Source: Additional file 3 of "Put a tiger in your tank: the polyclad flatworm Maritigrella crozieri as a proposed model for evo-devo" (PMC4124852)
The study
The authors present the marine polyclad flatworm Maritigrella crozieri as a candidate species for evolutionary and developmental biology, describing its adults, embryos, larvae, transcriptome and regeneration. Its embryos hatch after about 8 days as Müller's larvae, which have eight lobes, three eyes (two cerebral, one epidermal), short cilia over the epidermis and a band of longer cilia along the lobes.

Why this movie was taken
It is part of the description of larval behaviour, using a light assay similar to one used earlier for larvae of the annelid Platynereis. Untreated 2-day-old larvae are filmed together in an embryo dish lit from the left side of the frame. It is a single view with no fluorescent marker; the larvae are most likely the small pale bodies on the dark background. This is the plain recording; a separate file shows it thresholded with drawn tracks. Frame interval, total duration and scale are not stated, and no clock or scale bar is visible in the first and last frames.

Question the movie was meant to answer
How do the larvae move, and does the position of the light affect where they go?

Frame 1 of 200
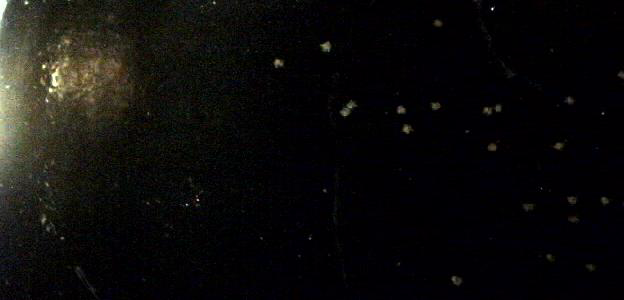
These are Müller's larvae of a polyclad flatworm, two days old, each a small ciliated swimmer steering itself through open water. Short cilia cover the epidermis, and a band of longer cilia runs along the eight lobes and probably supplies most of the thrust. Hatchlings of this species are known to be positively phototactic and to swim in a right-handed helix, epidermal eye leading (PMC2876153). Light could enter through that epidermal eye and two cerebral eyes, all of which express opsins (PMC6805122). In Platynereis trochophores, each eyespot photoreceptor synapses directly on the ciliary band and adjusts its beating as the rotating body brings the eye into light (PMC3687135). In Maritigrella the eyes lie away from the band, so signals probably pass through the brain, which may steer with body muscles as well as cilia (PMC2876153). None of this is resolved here; the assay asks only whether a light on one side biases where untreated larvae go.

At the start, roughly twenty larvae are spread, singly or in close pairs, through the middle and far parts of the dish, with none clearly recognisable next to the lamp. Some outlines look notched, consistent with lobes, but eyes and cilia are not resolved. The mottled bright patch near the lamp could also hide animals. One frame shows neither swimming nor heading, so this distribution is the baseline: it may reflect where they were released rather than avoidance of light.

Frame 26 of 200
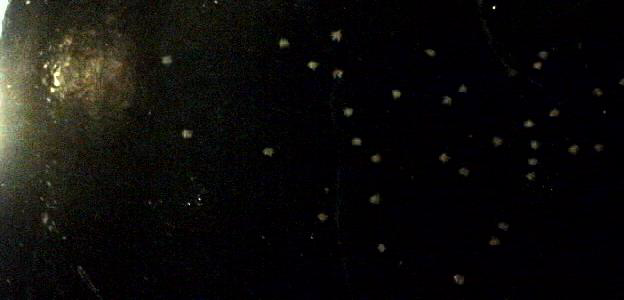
The larvae are swimming actively, and most are travelling toward the lamp, which fits the positive phototaxis known for hatchlings of this species (PMC2876153). One larva from the far half crosses to the lamp side on a nearly straight course, while the larva that began closest to the light advances at about a third of that speed and slows near the end. Several others weave from side to side as they advance, as expected when a right-handed helix is seen from above. Others differ: a lobed individual loops within a small area, and one at the lower edge does not move at all. Such differences between animals sharing the same water argue for ciliary propulsion over a simple drift current, although heat from the lamp could stir some flow.

More than thirty larvae are now visible, up from about twenty, as animals enter from the far side of the dish. Crowding alone could spread them into the empty zone, but the sustained lampward runs suggest steering, probably by eyes acting through the brain on cilia and body muscles. Without a dark or reversed-light control, the cue remains unproven.

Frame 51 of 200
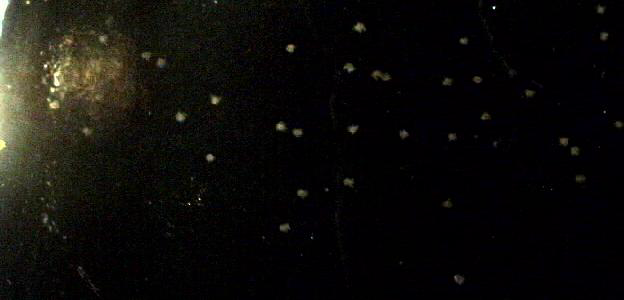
The larvae's lampward bias is growing. About nine now occupy the third of the dish nearest the light, up from two, and several can be followed there on fairly direct or gently weaving courses. The leader holds its pace until it nears the lamp, slows to roughly half, then continues to the bright edge. So strong light does not turn this animal back, though one larva cannot exclude avoidance at high intensity. Its slowing could mean altered ciliary beating, an effect of the dish wall, or swimming up or down in a view that records only horizontal travel.

The response remains mixed. Larvae still wander in the far part, one of them circling, a strongly lobed one creeps slowly away from the lamp, and the one at the lower edge has not moved, so it may be stuck or resting. Opposite headings among neighbours further weaken uniform drift as the explanation. About nine larvae cross the middle of the view lampward and none crosses back. Random dispersal from a far-side start would favour that direction too, but so one-sided a traffic makes eye-guided steering the likelier explanation.

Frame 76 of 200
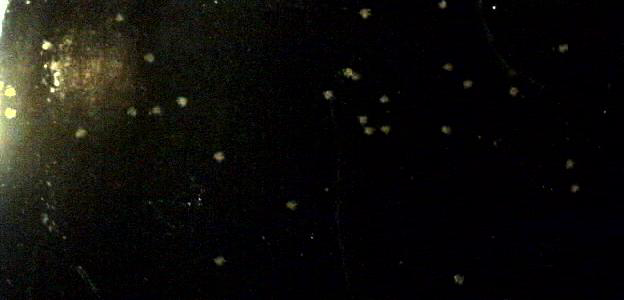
The larvae keep streaming toward the lamp, and the far third of the dish empties from about fourteen animals to nine. The fastest runner crosses more than a third of the view from mid-dish, and another leaves the far third on a mostly lampward course. Six larvae enter the lamp-side third and none comes back out of it. Such sustained, one-way runs fit steering, probably eye-guided, better than larvae wandering at random and merely stopping where light is strong.

The lamp-side count barely rises, because newcomers replace larvae that reach the lit edge. About four pass into that edge and are lost, while two others linger beside it, shifting position over short distances. The lost animals may have left the view or be hidden by glare, so counts here underestimate arrivals.

About six larvae hover or loop mid-dish near swimmers that pass steadily, and the lobed one still creeps elsewhere. At least two of the hoverers had just swum in from the far third before slowing, so they are not simply animals that fail to respond; they may be swimming vertically. The larva at the lower edge remains still.

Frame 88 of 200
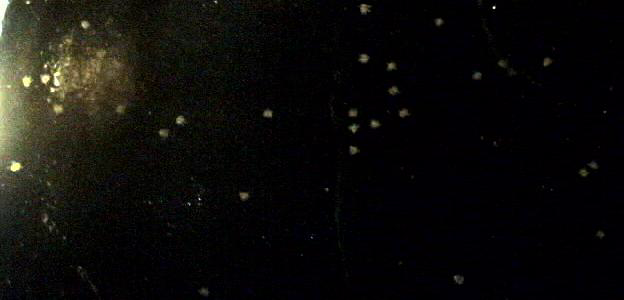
Larvae are still feeding into the lamp side, and several on the far side now visibly change course. Two that were swimming away from the light slow, turn and head back, a reorientation that could be active steering, probably by eyes that alter ciliary beat. A third runs lampward, doubles back and returns to where it began, completing one more of the circles it has been swimming, so single turns can also be part of ordinary looping or of a tightly wound helix seen nearly end-on.

Mid-dish hovering is not a fixed state: one larva there barely advances at first, then sets off steadily toward the lamp, while two more arrive from the far side. Four neighbours only shuffle, which may reflect temporary changes in swimming, vertical travel or differing responsiveness.

The two larvae that lingered at the lit edge have now passed into it and disappeared, so their pause was not lasting avoidance. Others approach behind them, keeping the visible lamp-side number near nine or ten. Another larva nearby moves almost entirely crosswise, and the one at the lower edge remains still.

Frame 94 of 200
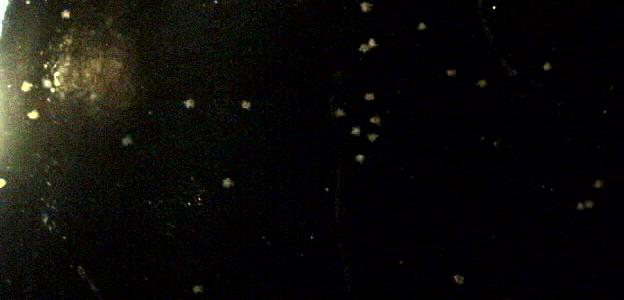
The larvae keep a net lampward drift, but individual headings at any moment vary widely around it. The fastest swims from the far third on a nearly straight lampward course, while its close neighbour first edges away, then stalls. In the middle group, two larvae that had been hovering near the others now advance lampward, one at the near side shifts more slowly, and others barely progress or edge back.

Light does not hold every larva once it gets closer. One lamp-side animal pauses and heads back toward mid-dish while the larva beside it continues toward the lamp. Two others hover near the bright edge as another closes on them, and one reaches the edge of view.

At the far end, two larvae travel crosswise while a third swims the opposite way to meet one of them. Such opposed paths favour self-propulsion over shared flow. This stretch is shorter than one turn of the side-to-side weave these larvae make, so some of the pauses and crosswise legs are probably phases of a helix rather than decisions about light.

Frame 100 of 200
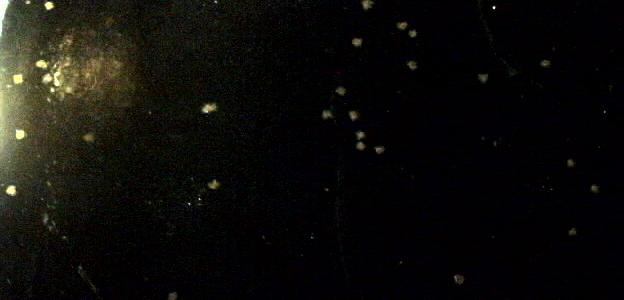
Larvae still drift mostly toward the lamp, but arriving there does not commit them to staying. The one that reached the lit edge holds briefly, then swims a short way back into the dish, so edge exits need not be final and counting each one as an arrival was too simple. Another larva slips out of the mottled glare on a lampward course, showing that the patch can hide animals.

Steering continues to differ between neighbours. Two lamp-side larvae swim toward each other along nearly one line until they touch, one lampward and one away; probably a chance crossing, since nothing here shows attraction. Mid-dish, three hoverers resume lampward swimming while one edges away. A close pair further back splits, one member heading steadily away from the light, and a far pair separates crosswise in opposite directions.

Such divergence from shared water requires individual propulsion. It suggests light biases ciliary steering without dictating heading, though contact between larvae or vertical swimming could also contribute.

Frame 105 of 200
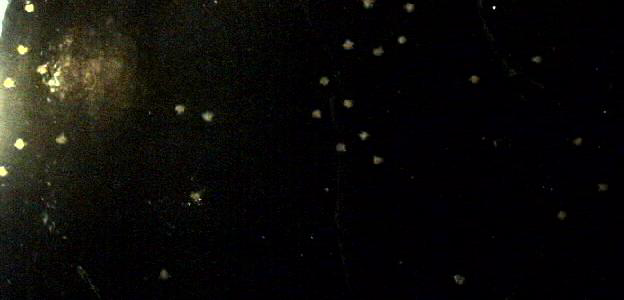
The larvae keep a lampward bias, and two mid-dish animals show how unevenly each one advances. One is heading slightly away, curves crosswise, then begins to bend back lampward; its close neighbour barely moves at first, then speeds up into a sustained lampward run. A passive particle in shared water would not do this beside slower neighbours, so both are propelling themselves. Whether their ciliary beating changed is less certain: a larva swimming in a helix, or tilting from vertical to horizontal travel, would also seem to turn and accelerate in a single overhead view. Whether the eyes triggered either change is not shown.

The two larvae described as touching overlap almost completely, then separate, so they may simply have crossed at different depths. One emerges on a steady lampward course; the other stalls and drifts crosswise.

Near the lamp, one larva slows somewhat as it approaches, another slides along the lit edge and a third is leaving at the edge. At the far end, one larva curves away from the light and another edges away, so the bias remains incomplete.

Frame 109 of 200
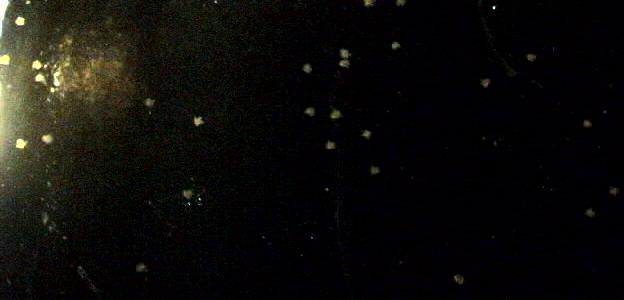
Larvae in mid-dish and near the lamp mostly keep heading lampward, while four of the five moving larvae at the far end travel away from the light. One of these swims away almost as fast as the two quickest lampward runners, so here the difference lies in heading rather than thrust. That fast one and a slower neighbour have been circling repeatedly, so their outward legs are probably parts of loops rather than fixed choices. A far larva may still receive too weak a cue: young larvae of this species are reported to swim toward bright light but away from dim light (PMC3995986), although the intensity along this dish is unknown.

Beside the lamp, two larvae pass out at the lit edge and a third reaches it, while a fourth stays almost motionless nearby as a neighbour approaches. Another separates from the glare, heading lampward.

In mid-dish, one larva runs lampward until it lies beside a neighbour moving mainly crosswise, while others barely shift. A uniform current cannot explain these paths, although more complex circulation remains possible.

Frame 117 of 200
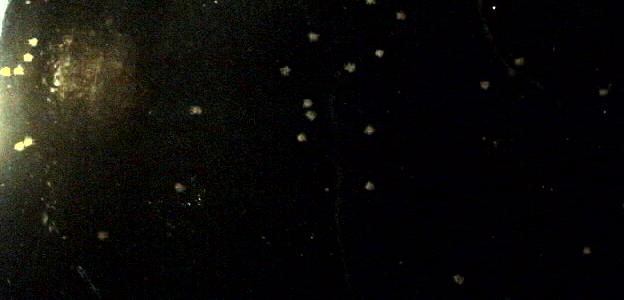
Most larvae that have reached the lamp now slow and linger there. All six near the lit edge stay: one runs in, slows steadily and stops against a resting neighbour, while another slips partly out at the edge and returns. Four draw closer together, one by swimming along the edge, probably because they share the light or a wall; attraction between larvae is not needed to explain it. Two others near the lamp accelerate lampward, one fades into the glare, and another stalls and doubles back.

At the far end, headings change within a few frames. One larva that was heading away curves through crosswise and begins to bend back, continuing a chain of circles about twenty frames around; another traces a small closed loop, one moves lampward, one turns away, and one leaves at the far side. Circles repeated in one direction fit tight helical swimming that makes little headway, rather than poor responders fleeing the light.

Mid-dish, an overlapping pair splits as one runs lampward then veers crosswise while the other nearly stalls, probably reflecting different ciliary steering.

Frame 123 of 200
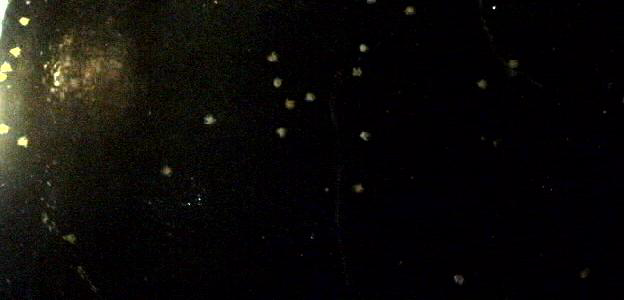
Larvae that paused beside the lamp are on the move again. Two that lay almost in contact sidle apart crosswise, then both turn lampward, one reaching the edge of view. Of the other four, one curves along the lit edge before bending lampward, two edge closer and one slips mostly out. This dispersal weakens attraction as the reason they gathered.

A far larva swims away from the light, turns and returns nearly to its starting point, as it has just done before. Some "hovering" is therefore tight looping rather than idleness. A helix whose axis points nearly up or down would look like this from above, although the depth is not recorded. Another far animal curves from slightly lampward to away, and one leaves at the far side.

In mid-dish, three larvae run lampward, two on curved courses; one leaves a neighbour that creeps the other way. Nearer the lamp, one swims steadily away while another slows to under half its pace on approach. The cue still probably biases turning without fixing heading, although helical or spontaneous looping could account for individual turns.

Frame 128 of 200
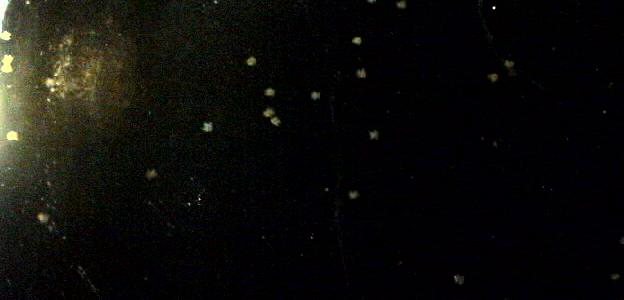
Larvae on the lamp side keep the lampward bias while steering beyond mid-dish stays loose. The two closest to the light beyond the lit edge both advance: one covers ground steadily from the dish's near-lower side, the other creeps. Of the six at the edge, two pass out. One slips back slightly and meets a neighbour almost in contact, while two others keep bending lampward. Another larva emerges from the lampward side of the glare.

In mid-dish, four larvae move lampward in parallel, two of them converging until nearly touching as the faster draws level with the slower, crosswise swimmer. Shared heading and unequal speeds can explain this without attraction. Three neighbours slightly farther back edge away.

One far larva runs steadily away, about as fast as the quickest lampward swimmer, so again heading rather than ciliary thrust differs. Another travels away, then begins to turn back at the end, as a loop would, and a newcomer appears at the far side. The larva at the lower edge remains still.

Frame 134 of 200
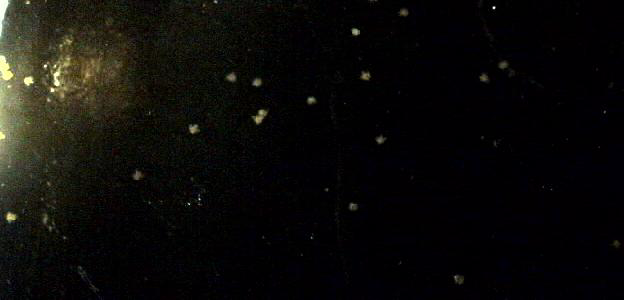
Larvae from the lamp edge of mid-dish inward keep heading lampward while those just behind them do not, so the bias again looks stronger closer to the light. The leader on the near-lower side and the one that left the glare both run in at almost steady pace. Slowing near the lamp, seen in other animals, is therefore not obligatory.

Five larvae behind them also advance. Two that were nearly in contact swap sides as they go, with the rear one catching up; crossing courses, probably at different depths, would explain this without attraction. At the lit edge one larva slides along to two neighbours, and another slips almost wholly out.

Four larvae farther back move crosswise in opposite directions or edge away, which suits individual ciliary steering rather than uniform drift. Yet distance does not settle heading: a far pair creeps lampward. One larva leaves at the far side, while the newcomer there edges in and stalls.

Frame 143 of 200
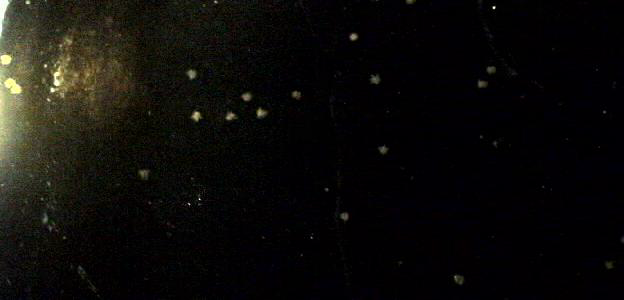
Two larvae well inside the lamp-side water now turn away from the light, although others beside them keep coming. One slows its lampward approach, curves crosswise and begins to head back, as it has looped before. Another, closer to the near-lower side, stalls and then creeps away, its notched outline changing as it turns, probably as the lobed body reorients. The lead mid-dish runner keeps going lampward but loses speed. Looping superimposed on eye-guided steering would explain both advance and reversal. Repulsion by bright light is less likely, since young larvae of this species are reported to be positively phototactic at high intensity and negatively at low (PMC3995986).

The overlapping mid-dish pair splits: one runs lampward while the other moves away, then bends back. Opposite headings from nearly one spot favour individual ciliary steering over shared flow.

At the lit edge, two larvae pass out, while another advances to meet a neighbour and stays almost in contact. Farther back, one leaves sideways, one of the far pair creeps lampward toward its partner, and a newcomer enters from the far side.

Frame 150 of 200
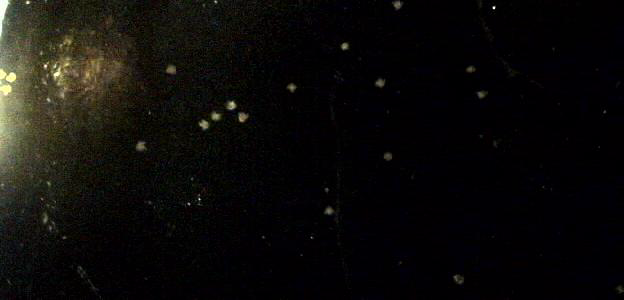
Larvae that had drifted off course near the lamp mostly bring their headings back, so the turns away in my last note were brief and fit looping around a weak lampward bias better than repulsion by bright light. One lamp-side larva swims crosswise, then arcs into a lampward run; the one that had crept away on the near-lower side now travels steadily crosswise and bends slightly lampward.

Just behind them, three larvae advance and close on a fourth that is backing away, forming a loose cluster. Opposing headings alone can bring them together, without attraction, and two of the three slow as they come in.

At the lit edge, one larva passes out while another emerges partway beside the two already there.

Farther back, the close pair splits, one swimming steadily lampward while its partner goes crosswise. Two mid-dish larvae edge away and one far larva heads outward. Individual ciliary steering, probably only biased by the eyes, explains this mixture better than uniform flow.

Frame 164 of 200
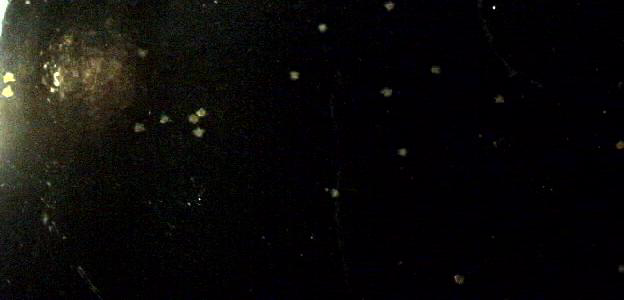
The larvae keep steering individually, and the loose cluster near the lamp breaks formation, which supports chance crossing over attraction. One member runs steadily lampward and leaves another nearly stalled. The hindmost overlaps its neighbour, then overtakes it toward the light. Three are close again by the end, which unequal speeds explain.

Two animals ahead of them show that lampward progress comes and goes. One hovers beside the glare for most of the interval, then abruptly speeds up on a slanting lampward course. The notched one swims crosswise, stalls, then bends lampward. Altered ciliary beating, or a helix tilting between vertical and horizontal travel, could underlie both, and the frames do not show whether the eyes triggered it. Animals in view now average well under half the speed of the opening frames, including several followed throughout, so the swimmers themselves have slowed or travel more vertically.

At the lit edge, larvae slip partly out and back, ending as two almost in contact.

Farther back, a close pair splits: one swims steadily lampward, its partner away. Two mid-dish larvae also edge away, another curves from lampward to crosswise, and a newcomer enters at the far side. The larva at the lower edge remains still.

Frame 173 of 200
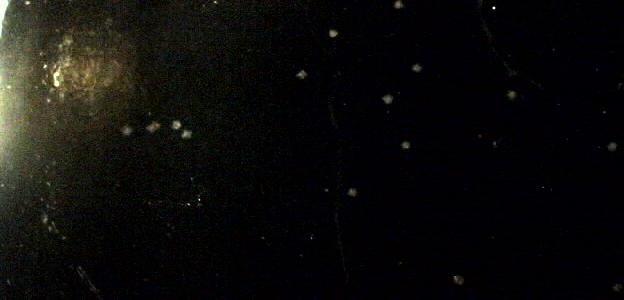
The larvae are split by position again: all five in the lamp-side cluster advance toward the light, while mid-dish animals mostly move away. The cluster strings out because its members swim at different speeds. The fastest travels roughly three times as far as the leader and overtakes its way onto the second animal until the two overlap. Unequal ciliary thrust on a shared heading explains that contact without attraction.

In mid-dish, one larva swims steadily away and three others drift outward more slowly. Their common direction leaves room for a slow local current, perhaps from lamp heating, but another larva runs lampward through the same water, so at least that one is propelling itself. At the far end, one moves lampward, one away and one crosswise, as expected if steering is only weakly biased there.

The two larvae at the lit edge converge, then pass out of view, and the one beside the glare fades into it. Fewer visible lamp-side animals therefore does not mean the light repelled them.

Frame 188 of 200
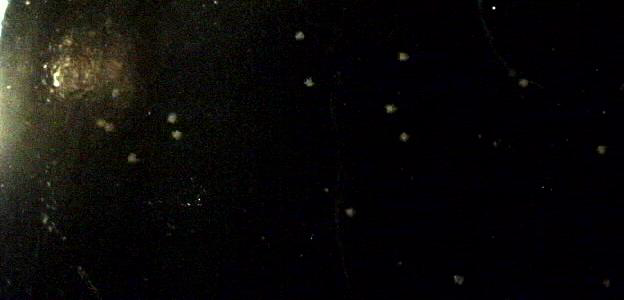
The larvae show how loose the lampward bias is by turning rather than simply running. In mid-dish, one still swimming away from the light curves crosswise, then bends back lampward in a smooth U-turn. At the far end, another does the reverse, moving lampward before curling away. Asymmetric ciliary beating probably produces both arcs, but only the first fits a correction toward light; spontaneous looping could explain either.

The lamp-side cluster loses its shared heading. Its leader backs off crosswise, stalls and then edges lampward, while the overlapping pair separates crosswise before both turn lampward and nearly meet. Behind them, one larva hovers as its neighbour swings past and heads lampward. Another becomes visible at the glare's edge and lingers there.

Slow mid-dish larvae now move crosswise in opposite directions, weakening the local outward current I considered last time. One larva runs lampward, another swims steadily outward, and the one at the lower edge remains still.

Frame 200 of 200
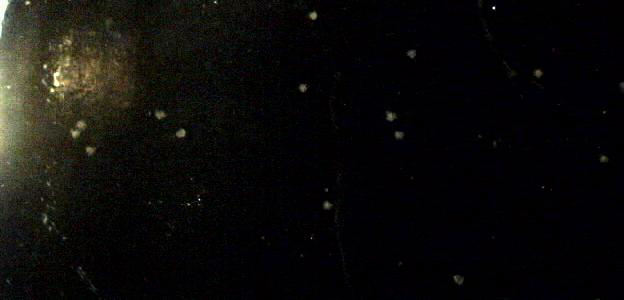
The larvae end the recording still biased toward the lamp on average, but far more slowly than they began. Those in view now swim at less than half the speed of the opening frames, and their mean lampward progress is about a quarter of what it was. Fast lampward swimmers have left at the lit edge, and many of those that remain have slowed, whether from adaptation, fatigue or more vertical swimming. Three near the light advance as a group, the trailing one fastest. The two ahead overlap, change their relative positions and slow, probably crossing at different depths. The animal beside the glare fades into it.

Farther back, one larva holds a lampward run, but three curve or drift into outward courses: a mid-dish animal bends from slightly lampward through crosswise to away, another stalls and then edges away, and a far one curls outward. One near the lamp does the opposite, drifting away before bending back. Turns toward light therefore need not last, which fits looping or helical paths over a lampward bias.

Only about four larvae remain in the far third, including a newcomer and the motionless animal, down from about fourteen a quarter of the way through. Repeated lampward runs and lit-edge arrivals favour positive phototaxis, probably eye-guided, although some larvae also left away from the light. Without a dark or reversed-light control, the cause stays unproven.

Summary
Two-day-old Müller's larvae swim individually, probably driven by the ciliary band on their lobes. Many weave from side to side every 12–30 frames or circle in place, as expected of the right-handed helix known for this species (PMC2876153). Three eyes could supply light cues, but neither cilia nor eyes are resolved here. The recording has no clock, so times are frame numbers. At frame 1, about twenty larvae lay in the middle and far dish, none clearly near the lamp. By frame 26 most were running lampward; about nine occupied the lamp-side third by frame 51. The far third held about fourteen larvae at frame 51, nine at frame 76 and four at frame 200. From frame 51 to about 171, roughly sixteen larvae passed out at the lit edge, a few slipping back; about ten left through the far or side edges. Six sat at the lit edge at frame 117, but some moved on by frame 123. Mean speed fell by more than half over the recording, partly because fast larvae left and partly because individuals slowed. One body at the lower edge never moved or changed outline.

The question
The larvae move by straight, weaving or curved runs broken by hovering, looping and turning, with speeds and headings differing between neighbours, and their net travel clearly favours the light. More than twenty crossed the middle of the view lampward and at most two went back; the lamp-side third gained larvae just as one-sidedly. Individuals mostly swam faster when heading toward the lamp than away. This fits positive phototaxis, reported earlier for hatchlings of this species (PMC2876153). The bias is strongest in the first hundred frames and weak at the end, and far larvae often headed outward (frames 109 and 173). Far-side entry, dispersal, slow flow, and animals lost in glare or beyond the view all weaken the inference. No dark or reversed-light control is shown.

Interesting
First, larvae combine lampward runs with looping and outward swimming, clearest at frames 88–123 and 188. Circles repeated in one direction, and weaving without net turning, suggest one helical swimming pattern seen from different angles. I am confident of the paths, less of that unity, because depth is not recorded. Three-dimensional tracking in darkness and under switched light direction, then after ablating each eye, would test it. The eyes are not next to the ciliary band, so steering probably runs through the brain rather than by the direct link of Platynereis (PMC2876153).

Second, far larvae swam outward while those nearer the lamp went lampward (frame 109), although at least two of them were circling. Young larvae are reported to move toward bright light and away from dim light (PMC3995986), so intensity could set the sign of the response. Graded intensities in a larger dish, filmed from above and the side, would decide. The same test would show whether larvae that turn or linger near the lamp (frames 100–143) are adapting, meeting a wall or simply looping.

Third, larvae followed throughout slowed, while one far circler kept its pace until it left near frame 130, which argues against a change in recording rate. Adaptation, fatigue or more vertical swimming could explain it. Longer filming with a clock, and a lamp switched off and on again, would separate them.

